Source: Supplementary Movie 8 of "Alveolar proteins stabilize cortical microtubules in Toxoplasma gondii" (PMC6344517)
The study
GAPM1a is a membrane protein of the alveoli, flattened vesicles under the parasite's plasma membrane. The authors tag it with an auxin-inducible degron (AID), designed so that adding the plant hormone IAA triggers its degradation, and test what the protein does in the parasite.

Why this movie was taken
It is the treated half of a pair; the other half is untreated. Live tachyzoites growing inside host cells (human foreskin fibroblasts) carry GAPM1a fused to mNeonGreen-AID (green) and mTagRFP-T-tagged tubulin TubA1 (magenta). IAA was added and imaging started immediately. Left: the two fluorescence channels merged. Right: greyscale view of the same field, apparently transmitted light. One frame every 7 min; the printed clock runs from 0 to 308 min, though the supplement says about 190 min. Scale bar probably 5 µm, as in the matching figure. Text and supplement disagree on which panel of that figure it matches.

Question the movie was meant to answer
After IAA is added, do the tagged protein's signal, the shape of the parasites or their arrangement in the vacuole change, and if so when?

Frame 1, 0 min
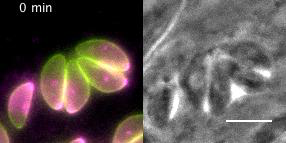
Four Toxoplasma tachyzoites share a vacuole inside a fibroblast, arranged as a rosette that two rounds of division would produce. Their basal ends converge, where sister parasites normally stay joined through a residual body, and their apical ends point outward.

Each parasite holds its crescent shape with a layered pellicle: plasma membrane, the flattened alveoli carrying GAPM1a, a protein meshwork, and, from other work, 22 microtubules running back from the apical ring along about two-thirds of the body. Both layers are visible here. GAPM1a outlines each cell and is strongest where neighbouring pellicles abut, while tubulin is brightest at the apical tips, where the conoid also contains it, and fades toward the basal third, leaving mostly GAPM1a there. Small tubulin spots in the mid-body are probably centrosome or spindle structures; I see no clear daughter buds.

IAA should recruit the AID-tagged protein to a ubiquitin ligase and the proteasome. The test is whether microtubules, shape and rosette persist without GAPM1a.

At this moment degradation has had no time to show: GAPM1a is at the periphery and the parasites are elongated, tapered and ordered. A neighbouring parasite, probably in its own vacuole, shows less GAPM1a relative to tubulin, so starting levels may vary between cells.

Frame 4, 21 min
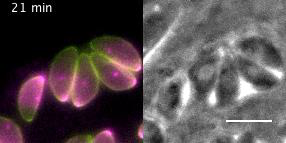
The parasites are losing GAPM1a from their alveoli while their form holds. The GAPM1a signal falls by a similar fraction each frame from the first 7 min onward, around the free edges and along the pellicles between sisters, to about 60% of its starting level over the rosette at 21 min; the outline is thinner but unbroken. Tubulin stays bright at the apical tips and in the mid-body spots, so a general loss of focus is unlikely. Early auxin-induced degradation fits this timing. Bleaching of mNeonGreen explains little of it, because the untreated rosette of the pair still has about 94% of its signal at the same clock time.

The loss is spread around each cell, with no obvious gaps or internal aggregates. Ubiquitin ligase and proteasome probably reach the tag from the cytosolic side of the alveoli, all over the surface.

The four sisters remain tapered, with basal ends converging, and their movement across the field is shared with the neighbouring parasite. Either enough GAPM1a remains, or the existing meshwork and microtubules can hold the shape for now.

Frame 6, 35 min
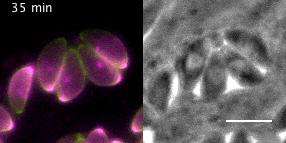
The parasites keep losing GAPM1a from their alveoli, and their shape and arrangement still hold. The decline goes on at much the same fractional rate, about a fifth to a quarter of the remaining signal per 7 min, leaving a little under half of the starting level at 28 min and about a third at 35 min. It remains as a thin but complete rim, easiest to see around the basal halves, where tubulin is sparse, and the neighbouring parasite's basal end has dimmed too. A steady fractional loss is what proteasomal clearance of an existing pool would give, with bleaching a minor part.

Where sister pellicles abut near the apical ends, tubulin now dominates the signal that GAPM1a previously shared. This suggests the cortical microtubules remain in place as GAPM1a falls, although this resolution cannot show individual filaments or how firmly they are held.

All four sisters stay tapered, with basal ends converging and apical tips outward, and the spaces beside the tips persist in transmitted light. Shape therefore does not track GAPM1a level minute by minute: the remaining protein may suffice, or the assembled cytoskeleton may weaken only slowly after its loss.

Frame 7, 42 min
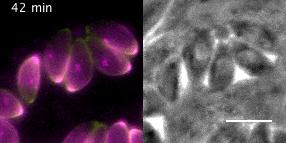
The parasites have lost still more GAPM1a from their alveoli, to about a quarter of the starting signal, yet the cytoskeleton still holds their form. A faint outline still runs round every sister. What remains looks clearest where the sisters' basal ends converge, and at the similar meeting point in the vacuole below, but this is mainly because the cortical microtubules stop short of the basal end and little tubulin signal covers it. The mNeonGreen signal itself is strongest at the apical ends and along the pellicles shared by sisters, so the basal ends are not where most GAPM1a persists.

Tubulin stays strong at the apical tips and along the apical pellicles, so a drop this selective does not suggest wholesale microtubule disassembly. The mid-body tubulin spots are more distinct in two sisters. Centrosome or spindle changes are possible, but a slight focus change would do the same, and no buds are visible.

All four sisters remain tapered and grouped around their basal ends. Their displacement is largely shared with neighbouring parasites, so it gives no sign of the rosette breaking up.

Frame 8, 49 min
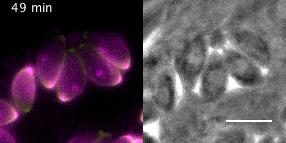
The parasites are down to about a fifth of their GAPM1a, and the body plan still only just holds. The remainder is spread unevenly: most is at the apical ends and along the pellicles between sisters, where tubulin outshines it, a very faint rim follows the rest of each body, and thin patches surround the junction where the sisters' basal ends meet. At so low a signal, the patchiness may only be a weak rim near the detection limit, so it does not show that the alveoli are breaking up. The untreated rosette of the pair keeps nearly 80% of its signal at this time, so degradation, not bleaching, accounts for most of the fall. The small rounded body at the junction, visible in transmitted light and with faint tubulin signal, is probably the residual body. The neighbouring parasite keeps a GAPM1a outline and some at its basal end.

Tubulin still marks the apical tips and pellicles, and all four sisters remain tapered around the same junction, their tips fanning out over roughly the same angle as at the start. Shape is therefore outlasting most of the GAPM1a, which favours slow weakening of an already assembled cytoskeleton, though the remaining pool could still suffice.

In the central sister, the tubulin spot lies closer to the apical tip. A centrosome may have moved, but a focus change could reveal a different structure, and no buds are visible.

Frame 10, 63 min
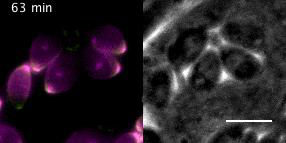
The parasites begin to round up, and their rosette starts to open. By 56 min the sisters are shorter and blunter at their basal ends, and at 63 min transmitted light, still sharp, shows four plump ovals around the residual body where tapered cells lay before. The apical tips spread apart as the bodies widen: the angle they span around the basal junction grows from about 95° to about 135°, and the tips of the nearer pair part from about 2.0 to 2.7 µm. The neighbouring parasite shortens slightly, from about 5.1 to 4.8 µm. All this comes after most of the GAPM1a has gone, as expected if the pellicle loses its stiffness once the protein is depleted.

The wide dark gap between the two pairs in fluorescence at 63 min is not a separation: the whole field darkens in both views, which hides the dim basal halves.

GAPM1a remains at the apical ends, as faint patches around the residual body, and in a basal cap on the neighbouring parasite.

Tubulin still marks every apical tip, so apical polarity persists. A spot is now visible in all four sisters, probably centrosomal. The central sister's lies mid-body again, so its earlier apical position was probably a focus effect or transient rather than lasting migration.

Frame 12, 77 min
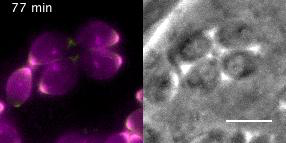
The parasites round up further and the rosette opens fully. By 77 min the sisters are about 4.5–4.8 µm long, against roughly 6 µm at the start, and broader, and the neighbouring parasite has shortened to about 4.4 µm. Transmitted light still resolves the outlines of four plump sisters, so this is a real change of shape and not only focus. Their apical tips now span about 175° around the residual body, so the one-sided fan has become two pairs pointing nearly opposite ways, still joined at their basal ends. Bodies that widen against each other in a small vacuole would be pushed apart like this.

Tubulin signal no longer stops short of the basal third: it fills the sisters more evenly toward the residual body. That could be tubulin released from shortening cortical microtubules into the cytosol, although tilt and overlap of cells could add to it.

GAPM1a at the junction appears as two small clusters, the neighbour's basal cap has thinned, and a distinct remnant stays at every apical end.

Tubulin stays concentrated at every apical tip. The cell body yields while the apical complex, whose conoid also contains tubulin, keeps its identity; this leaves open whether the cortical microtubules are shortened or disordered.

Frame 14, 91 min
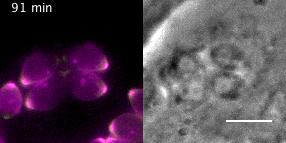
The rounded shape now holds. Over these 14 min the sisters stay as short and broad as at 77 min; the far pair keeps only a short point at its tips. Transmitted light goes out of focus at 84 min, but the rounding was already plain before that, so focus does not account for it.

The two pairs begin to fold back together: the angle their tips span around the residual body narrows from about 175° to 150°. This may be the vacuole tilting or settling around the plumper cells.

GAPM1a at the basal junction fades into diffuse flecks, and the neighbour's basal cap is very faint. A clearer remnant sits just behind every tubulin-rich tip. Since the tubulin spots in the mid-body carry no such signal, this is probably GAPM1a that resists clearance apically rather than tubulin signal bleeding through.

In one sister the tubulin spot lies more basally by 84 min and stays there, while its partner's keeps its distance from the tip. In normal parasites, centrosomes migrate basally before duplicating, so this could be cell-cycle movement, but no buds are visible. All four remain around the residual body, with apical polarity intact.

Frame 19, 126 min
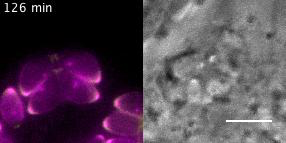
The rounded parasites fold back into a fan around their basal junction. Between about 91 and 126 min both pairs swing their tips toward the same side, by some 10–20° each and mostly from 98 to 112 min, so the angle they span narrows from about 150° to 110°, and tubulin signal fills the gap between the pairs. This undoes most of the opening seen at 49–77 min and returns the junction to one edge of the group. The sisters are probably pivoting about a shared attachment, although a vacuole tilting through focus could look similar, and transmitted light no longer outlines them.

The bodies remain short and broad. The neighbouring parasite is only about 3.9 µm long at 105 min, then looks somewhat longer again but not as long as at the start, so tilt varies its outline without restoring its shape. Tubulin now reaches through its basal third, which was nearly empty before. A cortical array confined to the apical two-thirds would not look like this, so some microtubules may have shortened and released tubulin; the bright tips and shared apical pellicles show that not all are lost.

GAPM1a persists at the apical ends and as two small clusters at the junction. The tubulin spots look irregular in one pair, but show no convincing duplication or buds.

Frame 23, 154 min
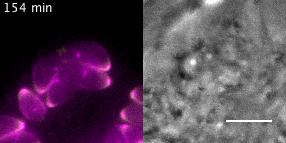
The parasites remain grouped and polarised while their surroundings carry them along. Most of the movement comes between 147 and 154 min, when the rosette turns slightly and the neighbouring parasite tilts in the same direction, ending beside the tips of the nearer pair. Other vacuoles shift too, so host-cell movement, deformation or drift of the field is more likely than parasite motility.

GAPM1a at the basal junction declines again: the two clusters thin to faint flecks, and the neighbour's basal trace, still present at 140 min, is no longer clear by 147 min. The apical ends keep more, and the neighbour still has a faint rim, so what is left is not confined to the base. Slow clearance, bleaching and defocus could all contribute.

The fan closes a little further, to about the angle it had at the start, so the sisters are probably still attached, but the cells in it stay short and broad; the neighbour is about 4 µm long, against about 5 µm before IAA acted. Tubulin still marks the tips and abutting pellicles, so microtubules are not all lost, yet it also fills the neighbour's basal third almost as strongly as its middle. One far sister's spot becomes more compact, perhaps a centrosome in sharper focus, with no buds visible.

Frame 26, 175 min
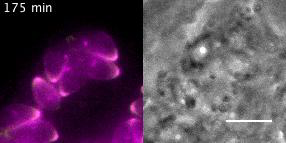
The parasites hold steady over these 21 min: the GAPM1a-depleted sisters keep their polarity and fan, with no further rounding. They stay short and broad, as they have been for more than an hour and a half, and do not regain their original taper; only the far pair's tips still come to a point. What the cytoskeleton sustains here for so long is therefore the rounded form, with its apical end intact, rather than the slender one present at the start.

All vacuoles and the bright body in transmitted light shift together, partly back at 168 min and forward again by 175 min. Stage or field drift may therefore explain more of this movement than host-cell deformation.

GAPM1a flecks at the basal junction change little, and the adjacent vacuole, now further in view, shows a similar trace between its parasites. Remnants at the apical ends are stronger than these flecks. A slowly cleared pool thus seems shared between vacuoles, though autofluorescent material remains possible for the flecks. Tubulin spots keep their positions beside the nearer pair's shared pellicle, without visible buds or clear duplication.

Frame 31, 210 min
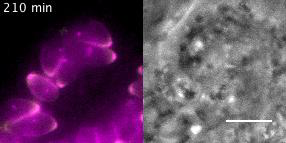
The parasites keep their polarity and fan while their surroundings reorient them slightly. The far pair's apical tips turn by about 7° around the basal junction, away from the nearer pair, mainly between 182 and 196 min, while the nearer pair hardly moves. The neighbouring parasite turns in the same sense, mostly by the end, and one parasite in the vacuole below also tilts. These turns come on top of a shared drift but are unequal, so stage drift cannot explain everything. Host-cell deformation or crowding by vacuoles shifting in from below is more likely than motility, because vacuoles turn together.

Shape does not change: the neighbour stays about 4 µm long and the sisters broad, so the rounding is neither advancing nor reversing. The nearer pair's edges are blurred by focus. GAPM1a flecks stay at both vacuoles' basal junctions, only slightly fainter, so clearance there is very slow or the remnant is autofluorescent. Tubulin still marks tips and shared pellicles. The mid-body spots hold their positions, without clear buds, so division is not evident about 3.5 h after IAA.

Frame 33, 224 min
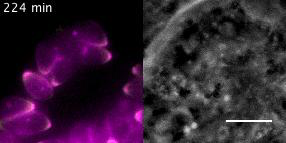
The sisters, now with little detectable GAPM1a, hold their fan, polarity and broad shape, and the parasites themselves show no new event. In the host cell, a broad curved band borders the rosette's outer side in transmitted light. It is already visible at 217 min and is clearer by 224 min; it may be the fibroblast's margin. The darkening at 224 min affects the whole field in both views at once, so it says nothing about host or parasite. All vacuoles shift the same way, slightly more in the vacuole below, consistent with drift plus mild host-cell deformation.

The far pair stops swinging away and keeps its pointed tips. The neighbouring parasite seems slightly shorter and rounder at 224 min, but the darkening trims dim margins, so this is not evidence of further rounding.

GAPM1a flecks at the rosette's basal junction are still faintly visible, while the lower vacuole's junction has moved to the field edge and can no longer be judged. Tubulin still marks tips and abutting pellicles, and the mid-body spots hold their places without clear buds.

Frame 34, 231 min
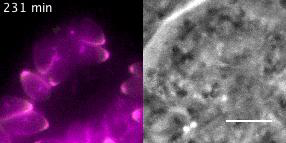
The parasites change little over this interval: the sisters keep their fan, broad bodies and apical polarity, with GAPM1a at the basal junction still only faint flecks that move along with the rosette. All the vacuoles shift together by a similar amount, so this is mostly field drift, with no new swing of either pair.

The whole field regains its usual brightness, and the neighbouring parasite's outline returns with it, so its rounder look at 224 min was not a change of shape.

The curved band beside the rosette persists and now has a sharp, bright outer line. Because the line was not there at 217 min, when overall brightness was similar, it is more than recovered brightness: the fibroblast's margin may be thickening or lifting, or a small focus shift may bring it out.

In the nearer pair, a tubulin line still runs along the shared pellicle into the mid-body signal, as it did before the field darkened. I see no clear daughter buds nearly four hours after IAA.

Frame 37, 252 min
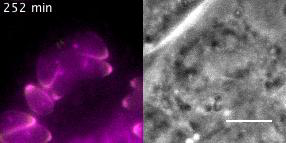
The sisters hold their fan and polarity for another 21 min, so the main change is again in the host cell. The fibroblast's edge beside the rosette straightens from a curve into a thick, bright ridge, mostly by 238 min, and stays that way while the field drifts. That makes real edge remodelling, such as tension or slight lifting, plausible, though refocusing still affects contrast and a neighbouring cell's border is possible. This edge change pulls none of the parasites out of formation.

The far pair keeps its pointed tips and the neighbouring parasite stays a short oval. All of them remain as rounded as in the preceding hours, with no further progression over four hours after IAA. GAPM1a flecks at the basal junction stay faint and travel with the rosette, consistent with a slow-clearing or autofluorescent remnant. In the nearer pair, the tubulin line running into the mid-body signal persists in all frames, so it is a stable structure, but its form has not developed into recognisable buds.

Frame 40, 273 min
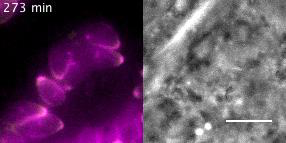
The parasites hold their arrangement as the fibroblast edge comes closer. Both sister pairs, the neighbouring parasite and the lower vacuole shift almost as one, without a new swing or separation. The bright host edge does not follow them exactly: from 259 min it lies slightly nearer the rosette, and by 273 min its end nearest the neighbour has faded. That modestly strengthens the case for real edge remodelling, probably the fibroblast margin or a neighbouring cell's border shifting, although refocusing could cause the fading.

In the nearer pair, the tip of the sister beside the neighbour dims steadily while keeping its position. Tubulin stays strong at most other tips, so this sister has probably tilted out of focus rather than lost its apical complex.

Faint GAPM1a flecks persist at the rosette's basal junction. About 4.5 h after IAA the sisters remain polarised and as broad as before, the far pair with pointed tips; I see neither further rounding, nor scattering, nor clear buds.

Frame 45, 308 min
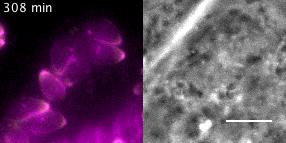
The parasites end the movie still grouped and polarised, but with shorter, broader bodies than at the start. Over these 35 min the nearer pair's tip beside the neighbour keeps dimming, and its partner's curved tubulin outline fades by 301 min. The far pair's outer tip also dims, while its partner's and the neighbour's stay bright, so tilt or focus explains this better than general microtubule loss.

The neighbour is still about 4 µm long and tubulin fills its basal third, where there was little at the start, so the loss of shape lasts to the end even though its outline varies slightly with tilt. The tips of the four sisters span about the same angle around the basal junction as at 0 min: their arrangement has returned, their slender form has not. Weakened or shortened cortical microtubules after GAPM1a depletion fit best, but this movie does not resolve them.

Faint GAPM1a flecks persist at the basal junction, with more at the apical ends and a faint rim on the neighbour. The host edge bends near 294 min and straightens again, without disturbing the fan. No clear buds appear, but the tachyzoite cycle takes about 7 h (PMC12345243), so this does not demonstrate arrest.

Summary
Toxoplasma tachyzoites keep their shape with a layered pellicle: alveoli containing GAPM1a, an underlying meshwork, and cortical microtubules running back from the apical ring. After IAA, GAPM1a faded around all parasites from the first frame interval, by about a fifth to a quarter per 7 min, to under half at 28 min and a fifth at 49 min. The four sisters stayed tapered through most of that loss. Between about 49 and 77 min they and the neighbouring parasite became shorter and broader, sisters going from roughly 6 to 4.5–4.8 µm long, and they stayed so to 308 min. As they rounded, their tips spread around the residual body from about 95° to 175°, then folded back to a fan of the original angle by about 154 min. Tubulin, at first scarce in the basal third, came to fill the bodies more evenly while the apical tips stayed bright. That shows the apical end persisted, but the tip signal includes the conoid, so it does not show intact cortical microtubules. No clear buds or egress appeared.

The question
Signal: yes, GAPM1a falls within minutes to about 18% at 49 min; the untreated rosette still has 78% then, so bleaching is a minor part. Shape: yes, from about 49–56 min, largely complete by 77 min and lasting. Treated parasites in another vacuole (Movie 10) round over the same period, while untreated ones (Movies 7 and 9) show no such rounding over about 170 min. Arrangement: the rosette opens and closes again but never scatters; untreated sisters fan out only by about 20°. The delay suggests that an assembled cytoskeleton fails after GAPM1a falls below some level. Other work describes GAPM1 as helping to stabilise these microtubules (PMC7228768, citing this study), which fits the tubulin change, though filaments are not resolved here. Whole-field darkening at 63–70 and 224 min, tilt and changing focus limit single-frame readings. The clock agrees with 45 frames at 7 min, so the times are probably right and the "about 190 min" loose.

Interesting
GAPM1a lingers unevenly. The strongest remnant sits just behind the apical tips, with a faint rim on the neighbour and weaker flecks at basal junctions of more than one vacuole. The apical signal is probably real, since tubulin spots elsewhere carry none; the flecks could be autofluorescent. Anchoring in the apical cap or poor proteasome access could protect it. Imaging untagged parasites, and immunostaining the tag over time, would test this.

The rosette's opening coincides with rounding, so broadening bodies may push each other apart around a flexible residual-body joint. The later closing could instead be the vacuole tilting. My confidence is moderate for the first and low for the second. Three-dimensional imaging with a residual-body marker would help.

Tubulin spreads into the basal third after IAA (basal-to-middle ratio from about 0.35 to 0.7–0.9 in the neighbour), whereas it stays near 0.3 in untreated parasites. Release from shortening microtubules is the likely cause, with overlap and tilt as alternatives. The nearer pair's internal tubulin line could be spindles, stalled buds or misplaced microtubules. Expansion microscopy of acetylated tubulin with centrin and IMC3 markers would distinguish these.

